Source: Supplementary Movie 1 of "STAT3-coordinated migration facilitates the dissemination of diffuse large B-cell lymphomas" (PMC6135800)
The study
The authors ask how human DLBCL cells move and spread, using cultured cell lines in collagen gels, mouse grafts and patient samples.

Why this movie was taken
It is part of the basic description of untreated cell lines. Five DLBCL lines (SU-DHL-5, HT, DB, OCI-Ly3, U2932) were embedded in 3D collagen gels. OEC-M1, a human head and neck squamous carcinoma line, was filmed for comparison in a "2.5D" collagen set-up (elsewhere described as grown on top of the gel). Transmitted-light time-lapse, apparently phase contrast, in greyscale; no fluorescent marker is stated. Title cards separate the parts (the first reads "SU-DHL-5, HT and DB cells"); the OEC-M1 part is a single panel. The exact layout of the other parts is unsure. Filming lasted 6 h for the DLBCL lines and 16 h for OEC-M1; the methods give one image every 5 min for the lymphoma cells. A clock (apparently h:min) and a 100 µm scale bar are printed in the OEC-M1 part.

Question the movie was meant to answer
What shapes do the cells of each line take in collagen, how do they move, and do the lines differ?

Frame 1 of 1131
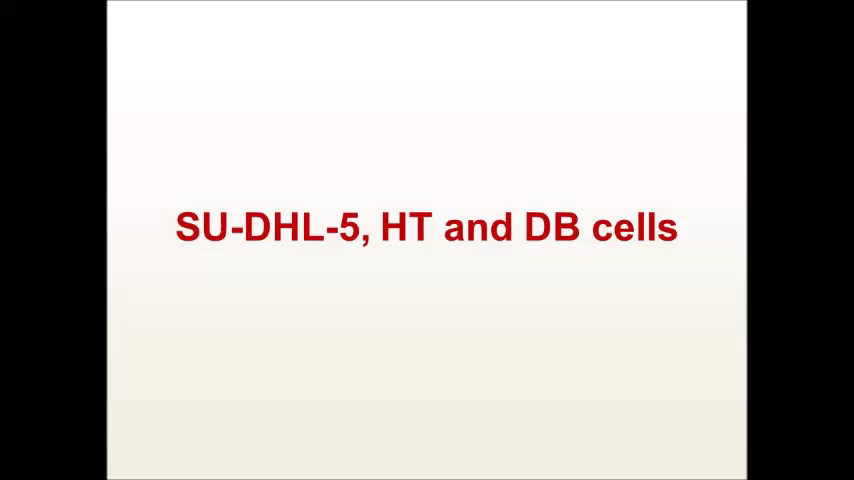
The system is a malignant B cell inside a mesh of collagen fibres, which it must grip, squeeze through or push against in order to move. DLBCL cells derive from mature B cells, and in other work SU-DHL-5, HT and DB are usually classed as germinal-centre-like, OCI-Ly3 and U2932 as activated-B-cell-like. Normal B cells are known to crawl in an amoeboid way: actin polymerisation or cortical pressure pushes out the front, myosin II contracts the cortex and rear to drive the stiff nucleus through gaps, and adhesion stays weak and brief. Many carcinoma cells instead elongate and pull on the matrix through integrin adhesions, although some round up and bleb, so OEC-M1 offers a useful contrast.

The untreated cells will show whether each line stays round, blebs, forms a polarised front and trailing uropod, or elongates, and whether those shape changes carry the cell forward. A cell can deform vigorously without travelling, so shape and displacement need separate judgement. Without a fluorescent marker, the movie can show outlines and movement but not actin, myosin or adhesions directly.

No cells are visible yet: this frame only names SU-DHL-5, HT and DB, so their starting state is still unknown.

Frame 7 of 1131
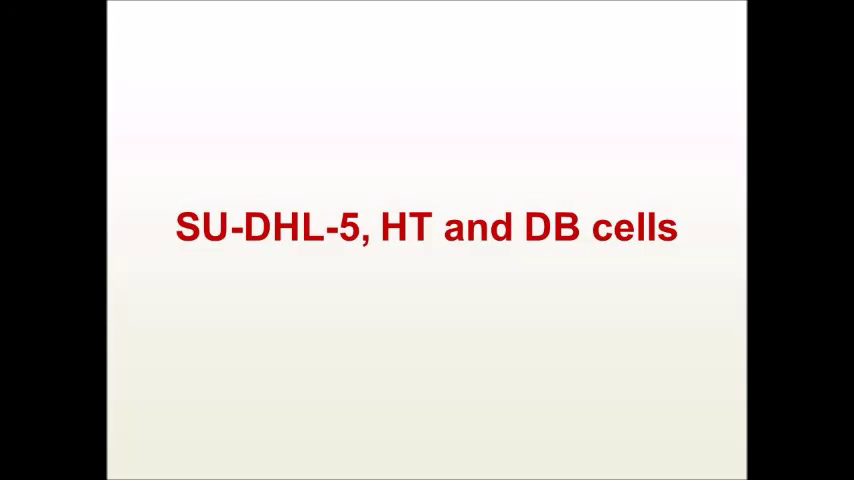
The lymphoma cells have still not come into view: the card naming SU-DHL-5, HT and DB remains, so no cell behaviour can be read from this interval. No filming time has visibly passed for the cells either, so the six-hour record of these three lines has yet to begin.

When the cells appear, the sampling will limit what they can reveal. In other cell types a single bleb typically swells and retracts within a minute or two, so at one image every 5 min most blebs would be caught only as isolated bulges, and their full cycle would be missed. A polarised front, a trailing uropod or net travel through the collagen usually persists for longer, so these should be easier to follow from image to image.

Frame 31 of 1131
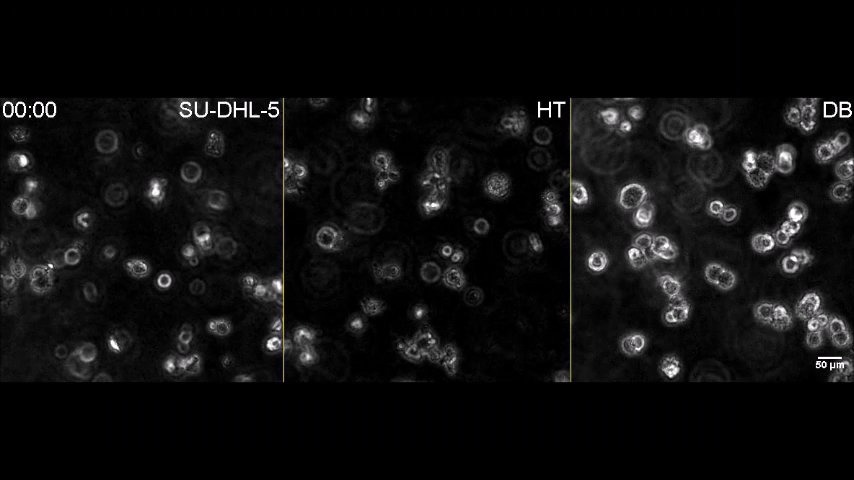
All three lymphoma lines start mostly rounded rather than spread or spindle-shaped along fibres, which fits a contracted cortex and weak grip on the collagen, though neither is seen directly here. At 00:00 many SU-DHL-5 and HT cells are single, with some oval or uneven outlines and irregular HT groups, whereas DB cells more often sit in pairs and small clumps. Touching cells may be recent daughters, cells that stuck together before embedding, or cells overlapping in depth. Faint, defocused rings mark cells lying above or below the focal plane, as expected in a 3D gel.

Roundness at the start does not predict immobility: cells may simply not have polarised yet. One time point cannot show blebbing or travel. By the printed bar many cells look about 25–50 µm across, larger than the 10–20 µm usual for lymphoma cells, so absolute distances need caution.

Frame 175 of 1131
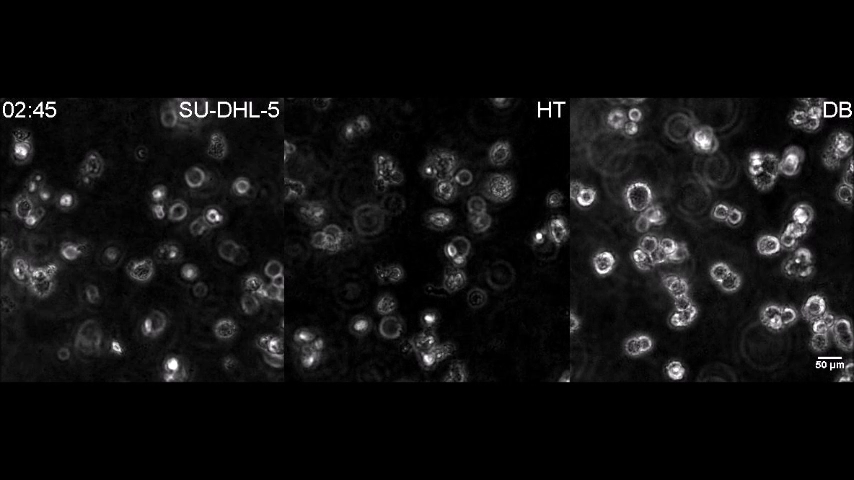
The three lines now separate by motility: many SU-DHL-5 and HT cells are travelling through the collagen, while DB cells largely hold their places. Immobile granular SU-DHL-5 cells act as landmarks that rule out gel drift, yet smooth cells around them appear, leave or change partners within 25–30 min. HT groups also rearrange around a few fixed cells.

The mobile cells are mostly compact but stretch briefly. One SU-DHL-5 cell, round at 01:50, is a rod at 01:55, a curved, tapered body at 02:00 and compact again by 02:05, having moved more than a cell diameter; another is a constricted rod at 02:30. This fits amoeboid squeezing through pores, probably driven by cortical actomyosin with brief, weak grip. Starting roundness clearly did not predict immobility.

DB cells appear to divide without travelling. One bright, round DB cell becomes a two-lobed pair between 02:40 and 02:45. Another, smooth at 00:50, is rough at 00:55 and lobed by 01:00, as blebbing at cytokinesis would produce. At least some DB pairs may therefore be daughters that never moved apart, although stronger adhesion between them remains possible.

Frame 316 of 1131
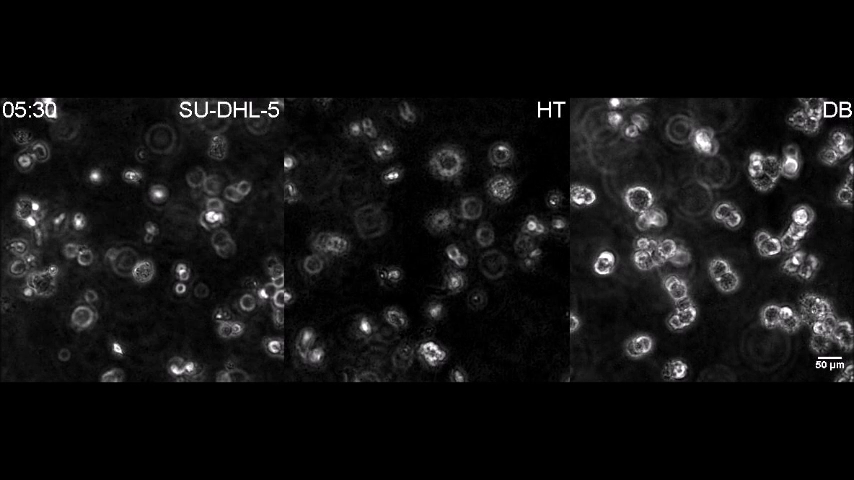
The motility contrast holds for nearly three more hours, so it is not a brief settling phase after embedding. SU-DHL-5 cells keep exchanging places around several fixed granular cells, and one central HT group thins to a single large, rough-edged cell that stays put. DB pairs still sit where they were, with only small turns.

Elongation is usually brief: one SU-DHL-5 cell is a short rod at 03:15 and compact again by 03:20, as in squeezing through a pore. One HT body is an exception, staying narrow and ragged beside a fixed group from 03:15 past 05:00. It could be one cell held in a tight channel or several cells moving in single file.

Some immobile cells probably divide. A granular SU-DHL-5 cell becomes a lasting doublet in place between 03:25 and 03:40, with no neighbour seen joining it. A smooth DB cell is very rough at 05:25 and two cells by 05:30, matching blebbing at cytokinesis. Another DB cell turns rough and swollen from about 04:15 and stays so for over an hour without splitting, which favours early death over a passing burst of blebs.

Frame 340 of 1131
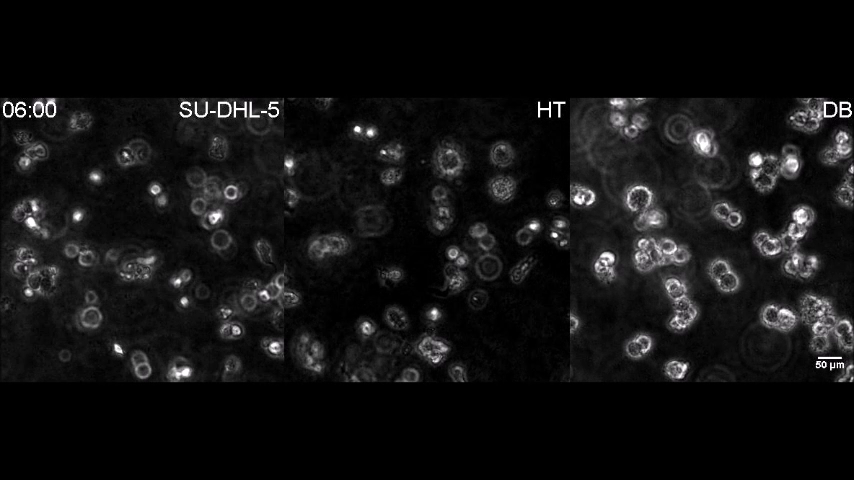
The motility contrast lasts to the end of the six hours: SU-DHL-5 and HT cells are still crawling and reshaping within 5–10 min, while DB pairs and clumps keep their places. Around one fixed granular SU-DHL-5 cell, smooth bright cells arrive by 05:45 and change sides between images, so by 06:00 the group is elongated. This looks more like motile cells gliding over or against a stationary one than one cell stretching, though overlap in depth leaves both possible.

Brief polarisation is clearer here. At 06:00 one granular SU-DHL-5 cell, compact minutes earlier, is narrow with a tapered end, and an HT cell is elongated. Contraction squeezing the body through a gap and drawing in a uropod-like rear would fit, but one image cannot separate front from tail. Granular texture therefore does not mean a cell is rigid or inert.

One DB pair becomes rougher in place, so its surface can change without travel; blebbing and early death both remain possible.

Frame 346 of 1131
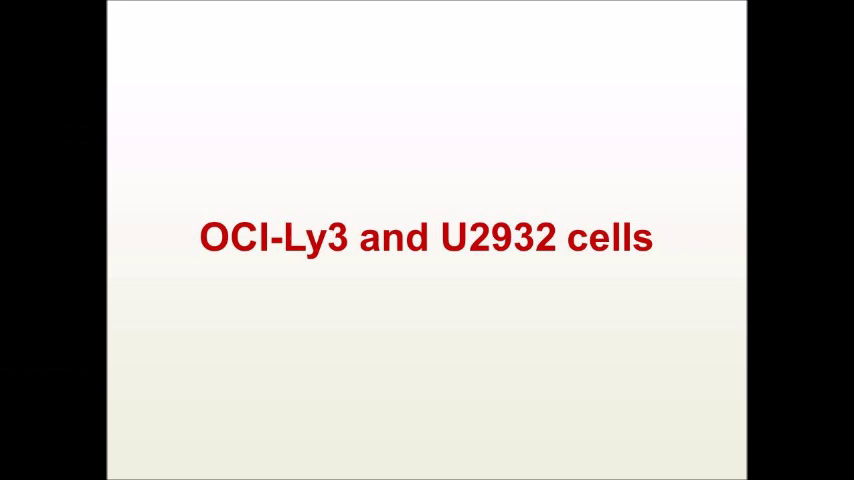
The first three lines finish their six-hour record without converging: SU-DHL-5 and HT were still crawling at 06:00, and DB was still holding its pairs and clumps. A card now introduces OCI-Ly3 and U2932, with no cells in view, so nothing can yet be said about their shape or movement.

The split already seen matters for reading them. SU-DHL-5, HT and DB are all usually classed as germinal-centre-like, yet they differ strongly in motility, so that class alone does not set how a cell moves in collagen. OCI-Ly3 and U2932 are usually classed as activated-B-cell-like, which in other work goes with chronic NF-κB signalling. That could alter adhesion or cytokine output, but any effect on motility here is a guess. Two lines could show whether compact, amoeboid-like travel also occurs in this class, but not whether the class causes a difference.

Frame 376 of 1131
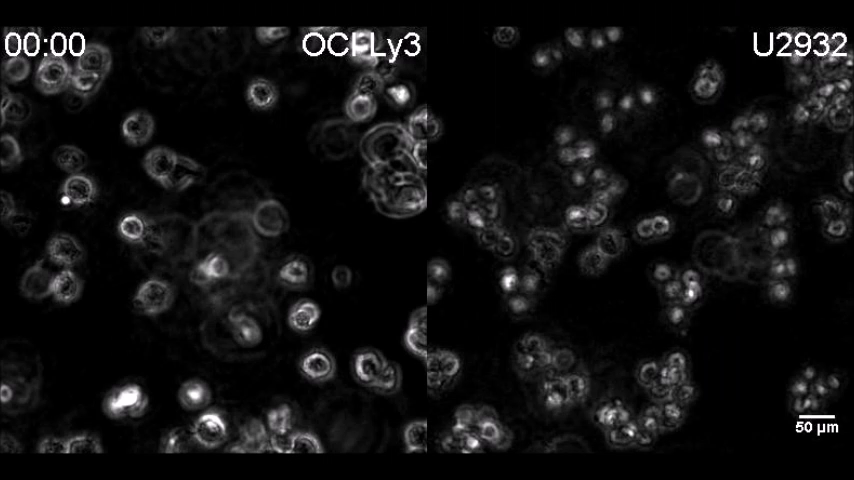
Both new lines also start mostly rounded, but they differ in how they associate: OCI-Ly3 cells are largely single, with some pairs and groups, whereas U2932 cells sit mainly in loose clusters of smaller-looking bodies. U2932 cells may hold together by homotypic adhesion, which in other activated B cells often involves LFA-1 and ICAM-1, or they may be daughters that stayed together or clumps not dispersed before embedding. Since both lines are usually classed as activated-B-cell-like, that class alone does not explain the clustering.

One OCI-Ly3 cell has an angular, tapering body against its side. It could be the cell's own protrusion or a deformed neighbour, so polarisation is possible but not shown. A small, very bright sphere beside another could be a bleb, an apoptotic fragment or debris.

This is 00:00, so motility cannot yet be judged. Clustered DB cells stayed put, but U2932 need not. By the printed bar cells again look oversized for lymphoma cells.

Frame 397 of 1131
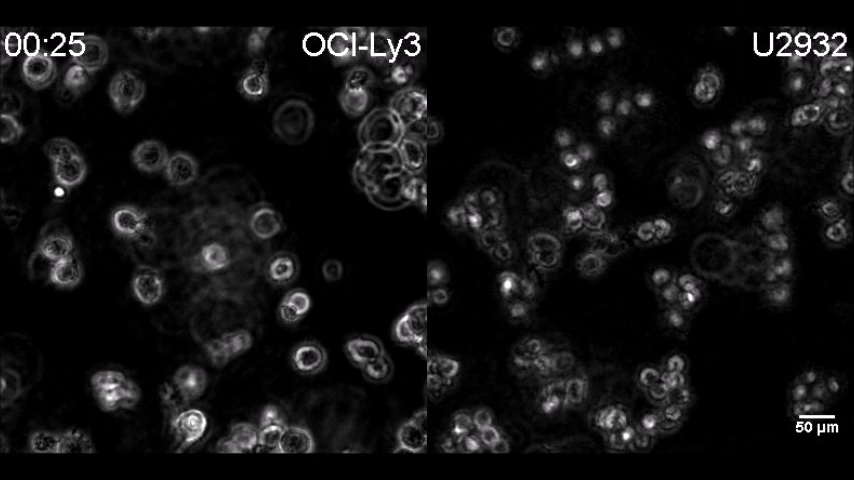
OCI-Ly3 cells are already crawling, while U2932 clusters hold together. The OCI-Ly3 field shifts slightly as a whole, so only movement relative to neighbours counts. On that basis one round cell moves steadily for about a cell diameter in 25 min, becoming oval or tapered near the end. A defocused cell goes from rounded to two-lobed to an elongated, constricted body. Such changes between 5-min images fit amoeboid deformation, probably cortical contraction pushing the body through gaps, though traction by adhesions is not excluded.

The angular body noted at 00:00 was a neighbour, not a protrusion: it rounds into a separate cell by 00:20. The bright sphere stays the same size and nearly fixed in the gel while its cell shifts toward another, so debris or an apoptotic fragment now seems likelier than a bleb.

U2932 cells mainly turn or shift within their groups, and some outlines change without travel. Cell–cell adhesion could restrain them, but weak polarisation could look the same.

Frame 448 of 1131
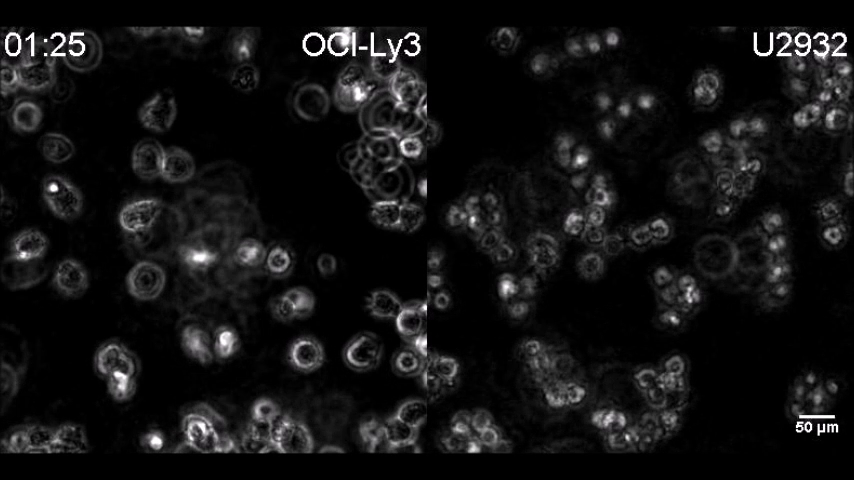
OCI-Ly3 cells keep crawling and reshaping as individuals over this hour, while U2932 cells stay bound into nearly the same groups and only turn or shift slightly. OCI-Ly3 contacts look brief in places: two touching cells part by 01:25, and another cell moves up beside a round neighbour that holds its place. Not every OCI-Ly3 cell is active, since at least one stays round and almost fixed throughout.

One OCI-Ly3 cell dies during the hour. It stays in place with a dark blister at its edge from 00:25, swells and loses its bright rim between 00:45 and 00:55, and is a dim, granular remnant from 01:00 onward. Swelling followed by loss of contrast suggests that its membrane gave way, so immobility here can also mean injury.

A defocused OCI-Ly3 cell goes from round to spindle-shaped at 01:05, then lies along a nearly perpendicular axis by 01:15, with little net travel. Such rapid reorientation suggests a pliable cortex probing the gel rather than stable spreading along a fibre, though tilting in depth could contribute. The bright sphere barely moves while its cell slides past and overlaps it, strengthening the case for debris or an apoptotic fragment.

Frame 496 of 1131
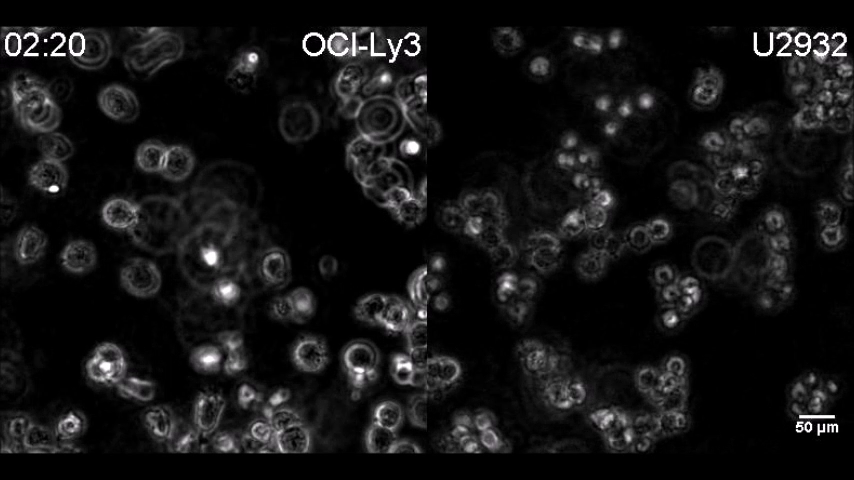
OCI-Ly3 cells now show clearer front–rear polarity as they crawl. One soft-focus cell approaches a fixed round neighbour over about half an hour, with a small knob trailing on the side away from its movement. The knob persists from 01:45 into 02:05, longer than a typical bleb, so it resembles a uropod, the contracted rear of an amoeboid lymphocyte. Probably myosin II pulls that rear forward, though myosin is not visible here.

Contacts remain brief: one cell leaves a round neighbour after 01:45, merges in outline with another by 01:55, and the two separate again by 02:15. Overlap in depth could explain the merging. Another cell travels about a diameter past a doublet that stays put, so gel drift is not the cause.

Deformation need not produce travel. A defocused cell becomes elongated, knobbed, ragged and then two-lobed while staying near the same partner, perhaps probing or caught in a tight gap.

U2932 groups keep nearly the same members, with only small shifts, so their cohesion now extends past two hours.

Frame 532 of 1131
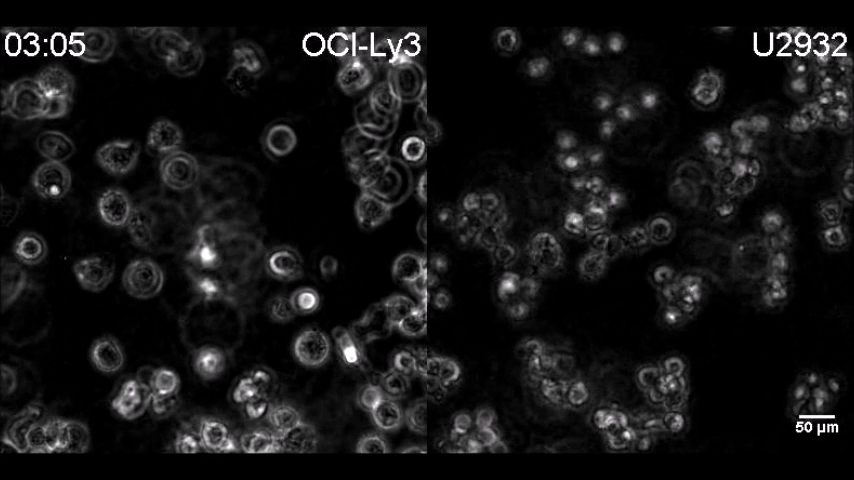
OCI-Ly3 cells keep switching between compact and stretched forms as they crawl, so their polarity looks transient rather than a lasting spindle state. One cell parts from a neighbouring group by 02:25, is pear-shaped with a tapered end at 02:50, and is round again by 02:55. At 03:05 a long, wavy outline lies between that spot and the group. It may be the same cell squeezing through a narrow gap, but overlapping cells could look similar. A rod-shaped cell also appears beside a round neighbour that stays put. Probably the cortex relaxes and contracts quickly while grip on the collagen stays brief.

Another cell leaves a group's edge by 02:35 with a small knob still present at 02:40, then rounds and re-tapers nearby, so a polarised shape need not give sustained travel.

U2932 groups keep nearly the same membership past three hours, with only small turns and shifts. This confirms stable cohesion or poor motility without separating the two.

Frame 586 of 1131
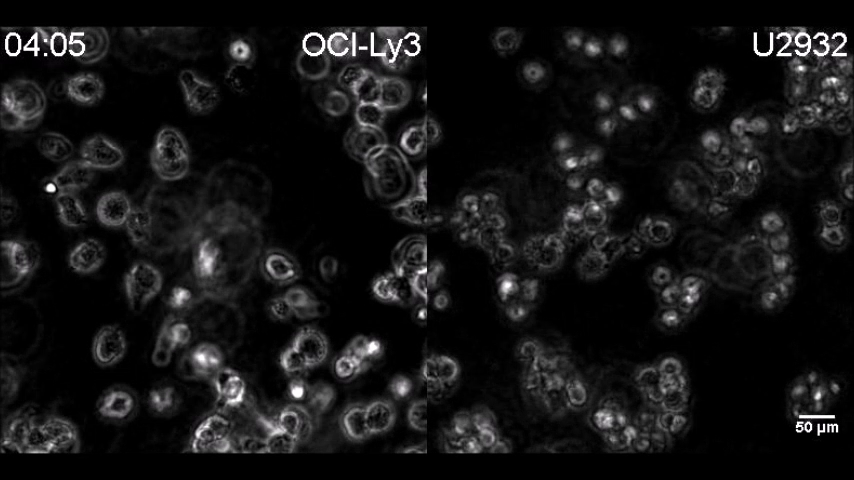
OCI-Ly3 cells are still crawling and deforming at four hours, often by sliding along other cells. One granular cell holds its place while neighbours rearrange around it: a compact group gathers beside it by 03:25, a curved body stretches between the two at 03:45, and smaller rounded bodies press against its other side at 03:55. Probably a pliable cell is wrapping past it with brief adhesion, though overlap in depth blurs identities.

Shape and travel still separate. One round cell becomes bent and irregular from 03:35 to 03:55, then tapered at 04:05, almost in place. Others are club-shaped with a narrow knob, which fits a uropod, but their direction of travel is unclear.

The round outline overlapping the bright sphere becomes two bodies by 04:05, either by division or because two cells had overlapped. They draw apart while the sphere stays put, further evidence for debris or an apoptotic fragment.

U2932 groups stay cohesive. One isolated granular body is a pair of overlapping cells throughout, and only turns in place.

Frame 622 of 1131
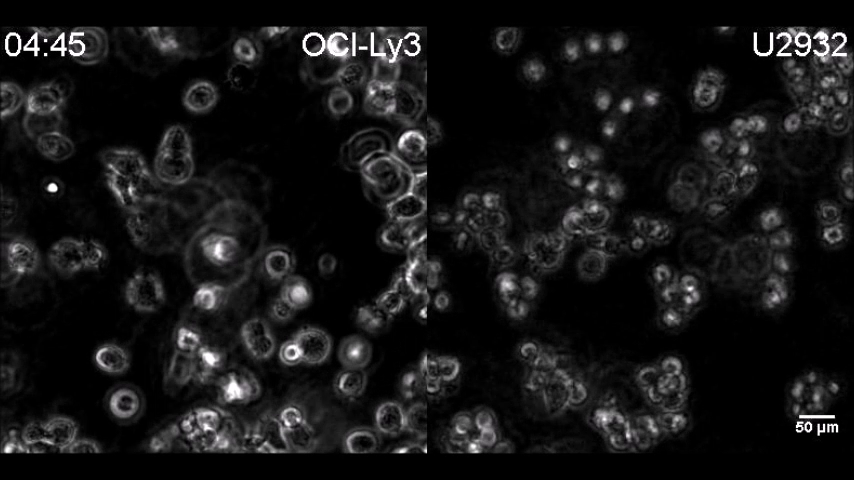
OCI-Ly3 cells continue to crawl by brief contacts, with one round granular cell serving as a fixed landmark. A partner on its flank is gone by 04:15. A nearby cell then tapers at 04:30, presses against it at 04:35 and is separate again as a compact oval by 04:45. A smaller bright body remains against the landmark, perhaps a bleb, a fragment or another cell in a different plane. This quick approach, taper and release fits weak grip plus cortical contraction rather than stable junctions.

Two round cells elsewhere barely travel. One of them was oval at 04:15 and then turns smooth and evenly round, which would suit mitotic rounding as well as simple inactivity.

The two bodies that had overlapped the bright sphere move off, one trailing a narrow dark streak at 04:15 that could be a stretched rear or a gap left in the collagen. The sphere now sits alone, which effectively rules out a bleb.

U2932 groups barely rearrange, and the isolated pair only turns. At the end of one chain, however, a large round cell becomes a rough, several-lobed body by 04:35, probably dividing in place.

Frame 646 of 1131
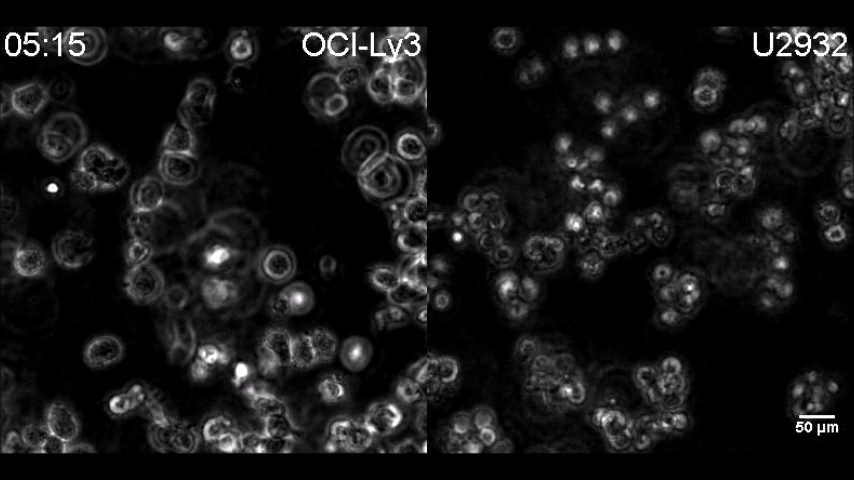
OCI-Ly3 cells are still crawling and squeezing past one another, and two round, stationary cells among them now divide. One that has stayed smooth and evenly round becomes two rounded bodies between 04:50 and 04:55, which remain close together. The granular landmark follows. Neighbours press against it at 04:50 and lie stretched along its side at 04:55 and 05:00. By 05:05 two equal granular cells occupy its place, and a neighbouring body makes a row of three by 05:15. Rounding, a sudden split in place and equal products fit mitosis and cytokinesis, although chromosomes are not visible. Part of the immobility in this line therefore reflects the cell cycle: a cell that rounds up to divide stops crawling.

A defocused, narrow outline persists for much of the half hour, longer than earlier brief elongations, perhaps a cell held in a tight gap. Elsewhere, cells line up in a loose file by 05:15. They may share a path of weak resistance through the collagen, but chance alignment is possible.

U2932 groups remain cohesive, with only small turns and shape changes.

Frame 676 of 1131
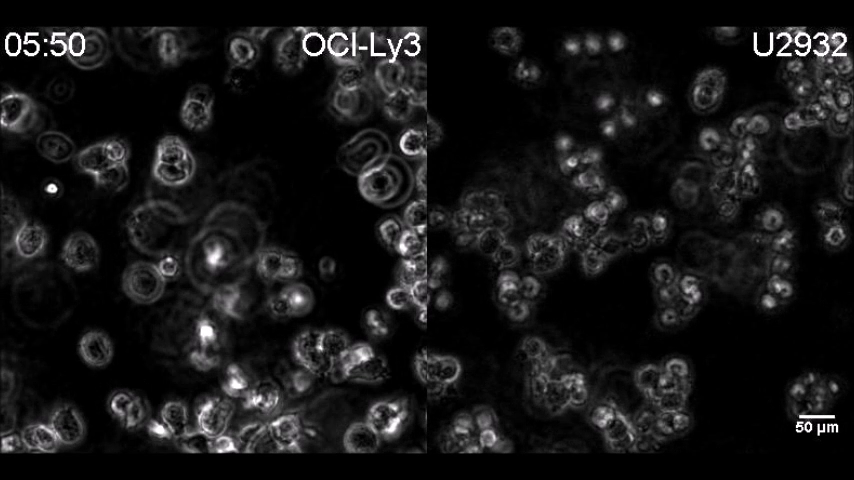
OCI-Ly3 cells remain motile close to six hours, and another resting cell divides. It stays smooth, evenly round and in place until 05:30, is pinched into an hourglass at 05:35 and is two rough bodies in the same place by 05:50. The pinch looks like a cleavage furrow, and the later roughness fits blebbing around cytokinesis. In the granular row, two similar cells stay side by side, as recent daughters would, while a third body tapers at 05:35 and the flanking cells rearrange.

The loose file breaks up by 05:30 as cells gather to one side, so a lasting shared path now seems less likely. Near its lower end, a small spindle with thin tips at 05:35 is compact at 05:40, matching quick cortical contraction and brief grip.

U2932 groups stay cohesive. The isolated overlapping pair presents a more oval outline, which turning would explain. Another isolated cell, round until about 05:10, is two uneven bodies by 05:25. Division is possible, but their irregular shapes also allow fragmentation in a dying cell.

